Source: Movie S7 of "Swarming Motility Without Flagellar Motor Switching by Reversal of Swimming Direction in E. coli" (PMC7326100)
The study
The authors examine how E. coli lacking cheY, whose flagellar motors do not switch rotation direction, move in crowded surroundings, both in swarms on agar and after growth in liquid.

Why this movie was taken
It follows flagella on cheY mutant cells grown in bulk liquid (TB solution), not swarm cells. Cells are in a quasi-two-dimensional water layer between a glass coverslip and a PDMS sheet, at about 5 cells per 100 µm². Flagellar filaments are stained with a fluorescent dye; according to the methods, flagella were visualised in a cheY fliC deletion strain expressing FliC(S353C), labelled with Alexa Fluor 568 maleimide. The text also mentions fluorescent labelling of cell bodies, but the body label in this movie is not specified. Single greyscale fluorescence panel, 100x oil objective, 80 frames per second (10 ms exposure). The printed clock runs from -0.4125 to 0.6125 s; the caption does not define time zero. Scale bar 5 µm.

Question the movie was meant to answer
How do the flagellar filaments and cell body behave as a liquid-grown cell without motor switching moves in a thin, crowded layer?

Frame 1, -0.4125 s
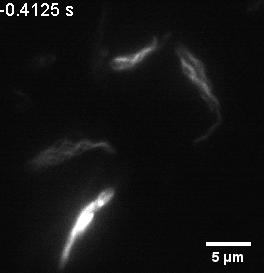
Each E. coli cell normally swims with several flagella rooted around its body, each a helical flagellin filament turned by a proton-driven rotary motor. When motors turn counterclockwise, the left-handed filaments gather into a bundle that pushes the cell from behind, while the body counter-rotates to balance the torque. Phosphorylated CheY normally switches motors to clockwise, which loosens the bundle and reorients the cell. These cells lack cheY, so their motors should turn only counterclockwise; any change of direction would have to come from mechanics, such as collisions, confinement or filament rearrangement. The experiment tests how bundle and body behave under those constraints.

At this moment, filaments on four clearly visible cells are largely gathered into elongated, wavy bundles rather than splayed, as expected for counterclockwise rotation. On several cells they seem to run along the body and narrow into a tail; one cell's slender tail bends sharply, probably through contact with an unlabelled neighbour or the confining surfaces. The brightest cell carries dense label along a curved axis, where body and filaments cannot be fully separated. Filaments that turn about once per 10 ms exposure would smear, so single helices are only partly resolved. Swimming direction cannot be read from one frame.

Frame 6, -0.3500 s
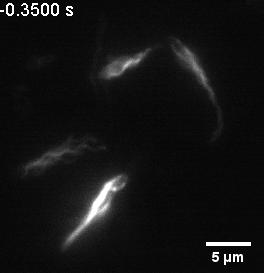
All four clearly labelled cells are swimming, each with its broad, body-bearing end leading and its tapered bundle trailing, which fits counterclockwise motors pushing from behind. The brightest cell advances about 2 µm in 0.0625 s, roughly 30 µm/s, while the others cover about 1 to 1.7 µm, and none reverses or sheds its bundle.

Around the brightest cell's body, the dense filament strand shifts from one flank to the other and ends beside a small loop at the leading pole. The body is probably rolling against the bundle's torque and carrying filament bases around with it, although the loop could be either a filament or the labelled outline of the pole. Its previously curved axis straightens as it advances.

The hooked tail on another cell now reads better as a flexible bundle drawn around a turn: its tip moves toward the bend, which stays nearly in place as the hook shortens. An unseen neighbour at that spot remains possible.

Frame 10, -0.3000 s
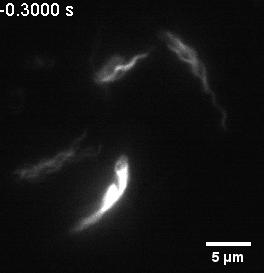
All four clearly labelled cells keep swimming body first with bundles trailing, so propulsion continues while body and filaments rearrange. The brightest cell advances about 2 µm in 0.05 s, roughly 40 µm/s. Its dense filament strand crosses the body and returns to the opposite flank, after making the reverse crossing in the previous interval. This strengthens the case for body rolling, probably near 10 Hz if each crossing is about half a turn. The straightening noted earlier was temporary: the axis bends again as the leading pole swings, suggesting that a body not aligned with its bundle wobbles as it counter-rotates.

The cell with the hooked tail now trails a nearly straight strand with waves about 2 µm apart, close to the pitch known for normal left-handed filaments. The hook opens as its tip swings outward, so a flexible, rotating bundle under drag explains it better than a fixed obstacle. The dimmest cell's strands diverge at the rear, yet it still advances; loose bundling there need not mean motor reversal.

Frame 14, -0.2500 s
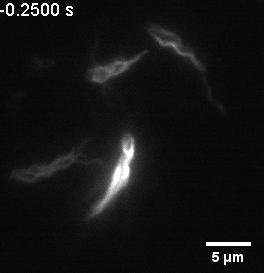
The brightest cell keeps driving forward while its body rolls against its bundle. Its leading pole advances about 2.6 µm and its tail about 2.2 µm, roughly 45 to 50 µm/s. Dense filaments near the pole shift from one flank to the other by -0.275 s and are mostly back by -0.25 s, while the pole tilts and returns. The tilt and filament pattern at -0.275 s repeat those at -0.350 s, so a full roll probably takes about 0.075 s, near 13 Hz and slightly faster than I first estimated. The trailing bundle then swings into line behind the body.

The cell whose hooked tail had opened advances about 1.7 µm with its tail following, and its strand is carried along one flank. The dimmest cell moves only about 0.6 µm. Its two rear strands stay separate throughout as one swings toward the bright cell. Counterclockwise filaments can split this way without motor reversal; divided thrust may slow the cell, and flow from its fast neighbour may deflect the strand.

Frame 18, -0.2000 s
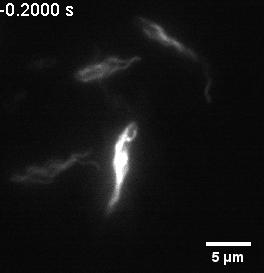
The brightest cell is still pushed forward as its body counter-rotates, but more slowly: its leading pole advances about 1.4 µm, roughly 28 µm/s. The dense filaments behind the pole stay on one flank until -0.225 s, lie on the other by -0.2125 s and remain there, while the pole tilts the opposite way. By -0.200 s the pole has returned to the tilt it had at -0.275 s, so the roll still takes about 0.075 s, near 13 Hz. Rolling at the same rate while swimming more slowly suggests that something resists forward motion, rather than that the motors have weakened. The bundle's end swings further into line, and drag from this realignment may contribute to the slowing.

The two upper cells each advance about 1.3 µm. On the one with the long tail, the tail bends away from the body axis again, consistent with a flexible bundle.

The dimmest cell makes almost no forward progress, although its two rear strands keep changing shape and the angle between them narrows. Its motors are probably still turning, with thrust spent against surface drag or an unseen obstacle.

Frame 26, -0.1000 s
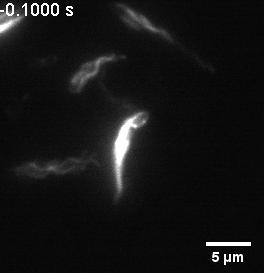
The brightest cell's forward motion becomes mostly reorientation. Its pole advances about 1 µm by -0.1625 s, nearly stalls until -0.1375 s, then swings sideways. It stalls beside a faint strand, perhaps a dim neighbour's filament, so contact is plausible but not shown. The dense filaments switch flanks by -0.1625 s, hold that flank while the pole is stalled, and return by -0.1125 s as it swings. That is one roll in nearly 0.09 s, slightly slower than the 0.075 s before, so the obstruction may be starting to slow body rotation as well as progress. The filament pattern around the pole is then the same at -0.1000 s.

The neighbour just ahead turns its body by about 25° while its bundle lags, leaving a bend between them. This is a turn without CheY, probably permitted by flexible hooks and filaments. The long-tailed cell advances about 3 µm as its tail straightens again, so that bending is reversible.

The dimmest cell still barely advances, but its rear fork largely closes into intertwined wavy strands, probably partial rebundling. A fifth, brightly labelled cell enters.

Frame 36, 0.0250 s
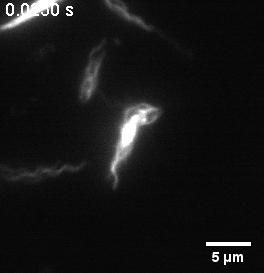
The brightest cell's body stops rolling, and its bundle then loosens, although its motors, lacking CheY, should not have switched direction. The filament pattern around the pole, which had repeated about every 0.075 s, stays fixed from -0.1125 to about -0.0125 s: dense filaments on the outside of the bend, the pole's loop on the inside, while the pole swings further aside. The pole is probably pinned against a surface or neighbour. The tail stays compact until about -0.0375 s, then frays into separate strands. From 0.000 s, filaments also bow outward behind the pole, forming a wide arch over it by 0.0250 s. The cell advances only about 1.5 µm in 0.125 s (about 12 µm/s). Arrest and bending probably load the motors unequally; in simulations, mismatched motor torques make bundled helices slip and eventually part (PMC3747275). This is not yet a reversal.

The neighbour turns its body about another 30° while its bundle swings into line behind, removing most of the bend.

The dimmest cell resumes swimming, covering about 1.5 µm as its strands gather into a narrower tail. This fits the idea that splitting had cost it thrust, though release from an obstacle is also possible.

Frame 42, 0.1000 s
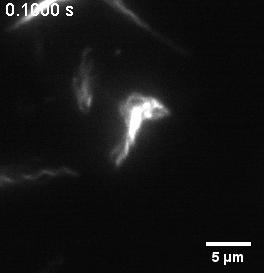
The brightest cell is giving up its rear bundle piece by piece while its filaments gather around the front. The tail end moves forward about 2.4 µm in 0.075 s, yet the leading tip advances only about 0.9 µm and nearly halts after 0.0750 s, so the span from tip to tail falls from about 10 to 8 µm. The arch meanwhile billows wider on the outside of the bend. Filaments are probably slipping or buckling forward from the tail as they keep turning counterclockwise, but tilting or polymorphic shortening could also shorten the tail. The dense region still moves about 1.5 µm toward the arch, so the remaining tail probably still pushes. The cell has not reversed.

The turning neighbour swims past at roughly 16 µm/s with its rear swung nearly into line. From 0.0750 s that rear broadens and blurs, with short strands standing off its flank, so it loosens a little too without stalling. A small spot that parted from its tail tip drifts separately, possibly a broken filament end. The cell with wavy rear strands keeps waves about 2 µm apart, consistent with normal filaments. Only the stalled, bent cell loses its bundle, which favours a mechanical trigger.

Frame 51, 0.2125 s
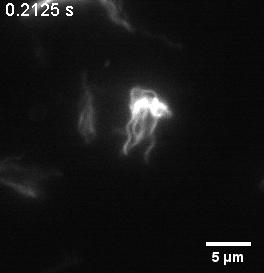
The brightest cell has stopped, and its rear bundle is now coming apart into individual filaments. The leading pole creeps about 0.5 µm, then halts by 0.1625 s, while the tail end draws in another 1.5 µm or so. By 0.1375 s one filament bows out on the inside of the bend. Its loop widens to reach the tail end by 0.1625 s, then opens by 0.1875 s into a separate strand with a free-looking tip. Probably its tip stayed caught in the bundle while its base shifted with the body, so it buckled before slipping free. The frontal arch sharpens and holds its shape, suggesting filaments that are jammed or turning slowly under high load. Thrust is now divided, without reversal.

The neighbour beside it, still swimming with a loose bundle, moves about 3 µm past, roughly 28 µm/s. At the edge, a compact, brighter cell swims in beneath the cell with wavy rear strands. The wavy strand stays visible beside it, losing its sharp outline only by about 0.2000 s. The broad spray there is therefore mostly two overlapping cells, so the loss of the bundle remains particular to the stalled cell.

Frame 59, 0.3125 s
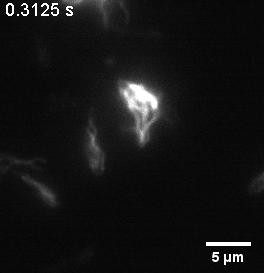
The brightest cell's splayed strands regather into one tail, which swings toward the pole that led before the stall, with no CheY-driven motor switching needed. The strands, still apart at 0.2500 s, draw together near their tips by 0.2875 s, cross by 0.3000 s and form one tapered tail by 0.3125 s. This tail includes the old tail strand and has turned only about 30° from the old tail's direction. Meanwhile the frontal arch is drawn into the dense region, and a new end pushes out where the arch was. The former leading tip stays at the opposite end and slides back about 1 µm. The body is probably beginning to back out past its loosened filaments, although dense label hides it, so a full reversal is not yet established. Counterclockwise filaments probably synchronise and wrap together again through flow once they point the same way.

The neighbour's strands open and retwist while it swims about 3.7 µm, so brief loosening need not stop propulsion.

The two overlapping cells at the edge now separate, the compact one moving inward and the wavy strand receding the other way.

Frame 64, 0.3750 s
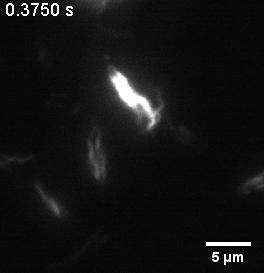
The brightest cell has regained a bundle and is swimming again on a new heading, consistent with motors that kept turning counterclockwise throughout. Its leading end advances about 2 µm, first at roughly 25 µm/s and then at about 35 to 40 µm/s as the filaments line up behind it. The tapered tail I described was only an intermediate: its strands reopen into a loop by 0.3250 s, and after 0.3500 s they are swept into the dense axis. The broad mass narrows into one slender, wavy strand. Filaments that wrap into the common bundle probably add their thrust, while drag sweeps back the rest; a few still stick out at the rear. So recovery probably needs only flow and flexible hooks. The end that led before the stall stays at the rear of the dense axis until strands hide it near 0.3625 s, and neither end swings round. The former rear pole therefore probably now leads, a reversal relative to the body, although the body itself is hidden.

The neighbour swims on with its rear strands parted, though more slowly, at roughly 17 µm/s. At the edge, the compact cell and wavy strand keep separating.

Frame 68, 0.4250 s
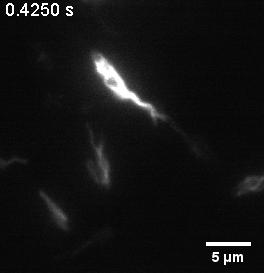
The brightest cell finishes rebuilding its bundle behind the body, and the reunited filaments now push it fast along the new heading. Its leading end advances about 2.3 µm in 0.05 s, roughly 45 µm/s, comparable to its speed before the stall. The loose rear loops curl inward by 0.3875 s, leave only a short fork at 0.4000 s, and become a slender, wavy tail by 0.4250 s. The tail swings about another 25° into line with the body but barely moves forward, so the span stretches from about 8 to 11 µm: drag probably draws filaments that had collapsed around the body out behind it. This recovery fits counterclockwise motors throughout.

A dark gap opens within the broad leading part, probably unlabelled body framed by filaments. That supports the body leading, probably with its former rear pole in front. The faint strand beyond the tail recedes the other way, so it is probably another cell's.

The neighbour still swims with parted strands, at roughly 17 µm/s.

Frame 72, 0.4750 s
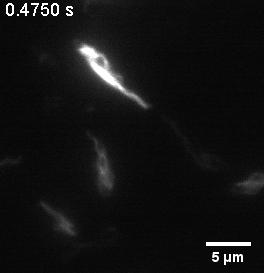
The brightest cell is now swimming steadily, with body and rebuilt bundle moving as one unit. Its leading end advances about 2 µm in 0.05 s, roughly 40 µm/s, and the tail end follows by about 2.3 µm, so the stretching seen during recovery has ended at a span of 10 to 11 µm. The last rear fork closes by 0.4500 s into a smooth, slender tail, probably because the remaining filaments have synchronised with the counterclockwise bundle.

The gap framed by filaments lies on one flank until 0.4375 s, is hidden by dense label, then appears on the opposite flank at 0.4750 s while the dense strand takes the other side. That fits about half a body roll in 0.0375 s, near 13 Hz, as before the stall. So the body turns freely again once the filaments are bundled. The gap could be exposed body, as I suggested, or a small filament loop bowed off it.

The neighbour's parted strands draw together, yet it swims no faster, at roughly 13 µm/s, so splitting alone does not set its pace.

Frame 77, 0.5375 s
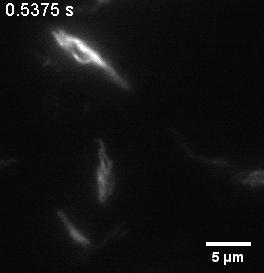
The brightest cell keeps accelerating on its new heading: its leading end advances about 3.5 µm and its tail about 3 µm in 0.0625 s, roughly 50 µm/s. The span stays near 10 to 11 µm, so the rebuilt bundle drives the cell at least as fast as before the stall.

Filaments around the body remain loose without costing it visible speed. One bows off a flank and falls back along the advancing cell until it merges into the bundle by about 0.525 s. A second gap opens near the front, shifts rearward, and becomes a loop on the opposite flank by 0.5375 s, as the dense strand changes sides. That fits about half a body roll, near 8 to 10 Hz, with drag or helical rotation carrying slack filament toward the tail. The changing loop makes a bowed filament likelier than the exposed body I first suggested.

The neighbour's strands cross and part again as it holds roughly 20 µm/s, while the lower cell stays compact at about 32 µm/s.

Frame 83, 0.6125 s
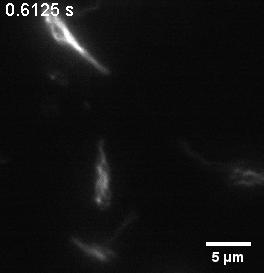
The brightest cell keeps swimming with its rebuilt bundle, its body probably rolling once against it. The tail end advances about 2.8 µm in 0.075 s, roughly 37 µm/s (the clock obscures the front). The dense strand crosses to the opposite flank by 0.5625 s and returns by 0.6125 s, with the loop taking the reverse path: about 13 Hz. The loop does not drift toward the tail, weakening my idea of slack filament carried rearward; a filament turning with the body, or body framed by filaments, fits better. Recovery therefore lasts to the end of the movie.

The neighbour's front advances only about 0.6 µm while its tail end stays put, so its thrust is barely moving it, perhaps because of surface drag. The lower cell still covers nearly 3 µm at its front as its axis swings about 25° where its path meets a faint strand, probably a dim cell's trailing filaments. Contact between the two could cause that turn; motor switching is not needed.

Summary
A peritrichous E. coli cell swims by bundling several helical filaments whose motors turn counterclockwise. Without CheY, motors should not switch, so rearrangements here are probably mechanical. From -0.4125 to about -0.2000 s, the labelled cells mostly swim with bundles trailing. The brightest covers roughly 25–50 µm/s while its body probably rolls at about 13 Hz. It stalls at about -0.1625 s and bends, and from -0.1125 s the filament pattern around its pole stops rotating. From about -0.0375 s its tail frays, filaments arch over the leading pole by 0.0250 s, and the rear tail shortens through 0.1000 s. By 0.2125 s the cell has stopped, with strands splayed. These converge by 0.2875–0.3125 s, swing toward the former leading pole, reopen, and are swept into a new bundle behind that pole by 0.4250–0.4500 s. The cell then leaves on a heading about 65° from its first one, at roughly 35–50 µm/s, rolling near 13 Hz again by 0.4750 s. A neighbour meanwhile turns by about 55° over two intervals, its bundle lagging and then following. Its rear loosens afterwards, but it keeps swimming.

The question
Largely answered for one cell. A liquid-grown cell without motor switching can stall, lose its bundle, rebuild it at the other end and swim away, and bundles can also bend and follow a turning body. Frames at -0.2000, 0.0250, 0.1000, 0.2125, 0.3125 and 0.4250 s show this. The end that led before the stall stays at one end of the dense region while a new leading end pushes out opposite it, and the strands then swing about 75° to trail from the old front. This favours a reversal relative to the body with partial body rotation; neither end is seen to swing round, so rotation of the whole cell is less likely. Dense label hides the body, however, and motor direction and the obstacle are not seen. The study's swarmer movies of the same mutant show similar splaying and regathering, so the behaviour is not peculiar to swarmers.

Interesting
First, body roll seemed to stop before the bundle failed: the pole pattern, repeating every 0.075 s earlier, was fixed from -0.1125 to about -0.0125 s, while fraying began near -0.0375 s. Pinning the body may load motors unequally, and mismatched torques part bundled helices in simulations (PMC3747275). Confidence is moderate for the order and low for the cause; holding a pole with optical tweezers while imaging filaments would test it.

Second, the brightest cell slowed by -0.2000 s while its roll period was unchanged. That suggests resistance to forward motion came before resistance to rotation. Confidence is moderate, because roll is inferred from filament position. A marker at one point on the body, filmed faster, would measure roll and confirm which pole leads.

Third, loose or split bundles had inconsistent costs: the dimmest cell sped up as its fork closed by 0.0250 s, yet the neighbour swam with a loosened or parted rear from 0.0750 to 0.4250 s. Strand angle, or drag from the surfaces, may matter more than splitting. Confidence is low; comparing strand angle with speed across many cells and layer depths would separate these.

